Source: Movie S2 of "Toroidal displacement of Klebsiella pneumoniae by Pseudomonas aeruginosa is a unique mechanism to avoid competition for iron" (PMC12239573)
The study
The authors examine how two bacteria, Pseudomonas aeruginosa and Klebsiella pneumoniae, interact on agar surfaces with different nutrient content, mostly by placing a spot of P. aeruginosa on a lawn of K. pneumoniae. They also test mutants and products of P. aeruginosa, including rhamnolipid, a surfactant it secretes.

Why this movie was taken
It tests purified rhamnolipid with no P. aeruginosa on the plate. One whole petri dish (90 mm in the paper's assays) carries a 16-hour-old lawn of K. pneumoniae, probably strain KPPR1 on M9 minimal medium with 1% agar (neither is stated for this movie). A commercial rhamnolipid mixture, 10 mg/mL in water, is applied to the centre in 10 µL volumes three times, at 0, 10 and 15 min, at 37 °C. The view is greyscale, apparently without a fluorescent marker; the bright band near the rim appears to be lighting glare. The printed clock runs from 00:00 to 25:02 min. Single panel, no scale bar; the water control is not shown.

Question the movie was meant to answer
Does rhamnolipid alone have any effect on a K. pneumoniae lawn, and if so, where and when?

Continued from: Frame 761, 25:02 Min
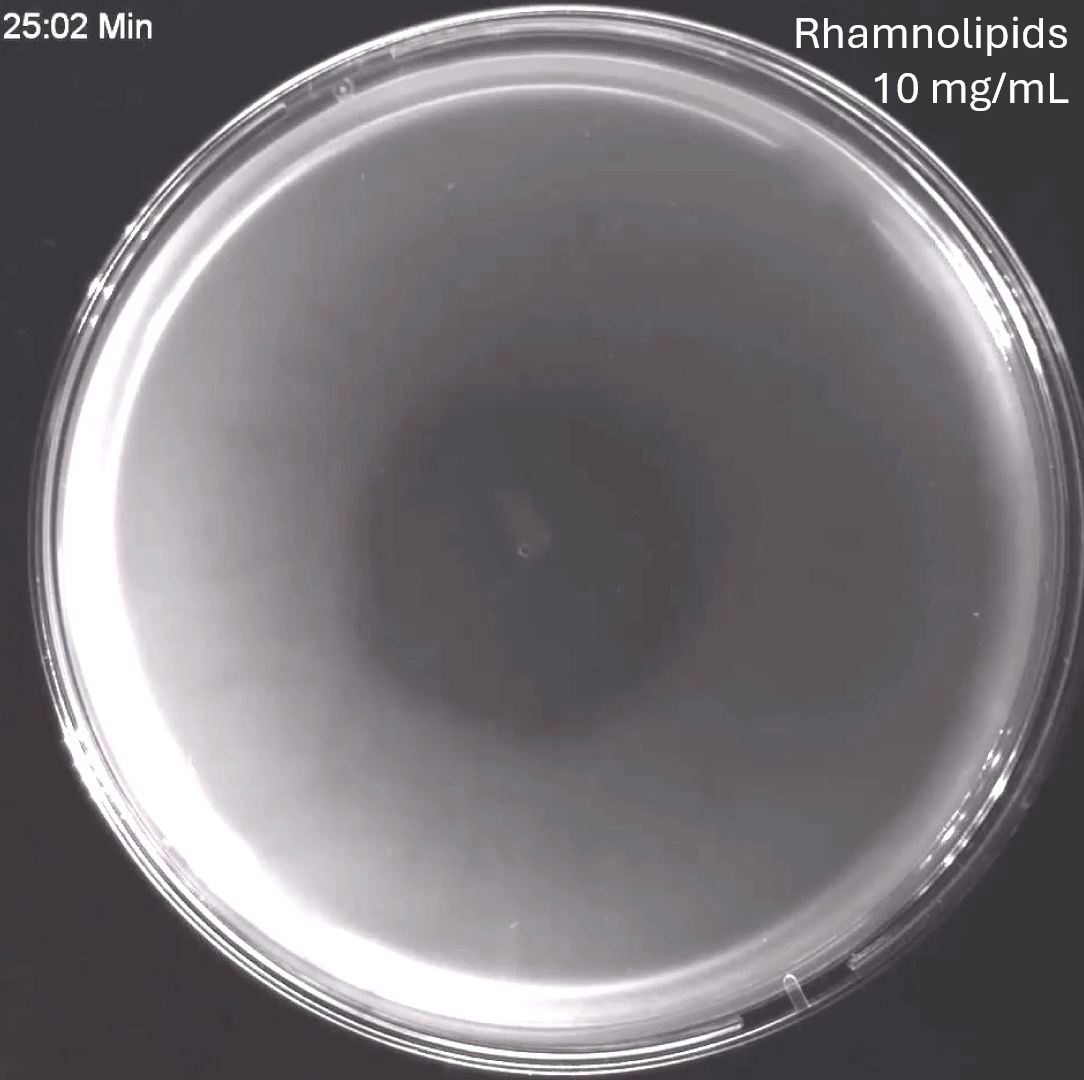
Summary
A lawn of *K. pneumoniae*, which typically lacks flagella, stays where it grew, as a layer of probably capsule-coated cells in a thin wet film. Rhamnolipid lowers surface tension, so a drop should pull fluid outward and may drag passive cells with it; it can also attack membranes.

The lawn stayed intact until the first dose, at about 00:09 to 00:14. The treated patch then widened by 00:22, dark fingers sprouted by about 00:29, and they spanned roughly 20 mm by 00:47. They reached about 25 mm by 03:27, then merged into a zone of about 27 mm that stalled by 09:49. That burst was too fast for growth or diffusion, so surfactant-driven flow probably caused it.

The second dose, near 10:10, produced no lasting advance, but paler patches inside the zone faded further from about 12:00. The third, near 15:38, was followed by a slow, lopsided advance that showed from about 16:32, gained about 2.5 mm by 19:09, and crept on to about 32 mm across by 25:02. The zone never refilled. Loss of cells is likely but unproven, because wetting or lysis could also darken the lawn.

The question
The movie answers this partly. It shows clearly that the lawn changed after rhamnolipid was added without *P. aeruginosa*, so live competitors are not needed. The change began at the treated centre, with fingers 15 to 20 seconds after the first dose, and stayed local. The frames at 00:00 (untreated), 00:17 (drop footprint only), 00:29 to 03:27 (fingers), and 16:32 to 25:02 (renewed spread) show this best.

It does not show that rhamnolipid, and not added liquid, was responsible, since the water control is absent here and this is one plate. Nor does it show whether the cells were moved, killed or only made less visible. The lawn farther out looked unchanged.

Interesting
First, the treated zone opened as branching fingers, and the paler lawn between them faded over many minutes, the last patches only after the second dose. This may be a fast flow instability followed by slower drainage or lysis. I am fairly confident of the two stages, less so of their causes. Tracer beads with fluorescent *Klebsiella*, in wild-type and capsule-deficient lawns, would test this.

Second, equal doses gave unequal responses: a fast burst, almost no advance, then a one-sided advance about twenty times slower than the first fingers. Residual rhamnolipid may weaken the gradient. The third drop's bubble lay about 2 mm off-centre toward the side that advanced, so placement may explain the lopsidedness, with tilt or a weak margin as alternatives. My confidence is low from one plate. Levelled replicates, centred drops, varied intervals and a matched single 30 µL dose would help.

Third, no clear pale ridge of displaced cells formed at the margin, only a brief, faint brightening beyond one first-dose finger. In the companion movie, a live *P. aeruginosa* spot clears this kind of lawn over hours, with a pale band around the clearing that is about 5 to 10% brighter than the lawn beyond, whereas any lasting brightening here is about 2% or less. Cells here may have spread thinly, lysed or remained in place but become less visible. Lighting differs between the movies, so I am only moderately sure. Viable counts and live/dead staining across centre, margin and outer lawn, beside water, would distinguish these.

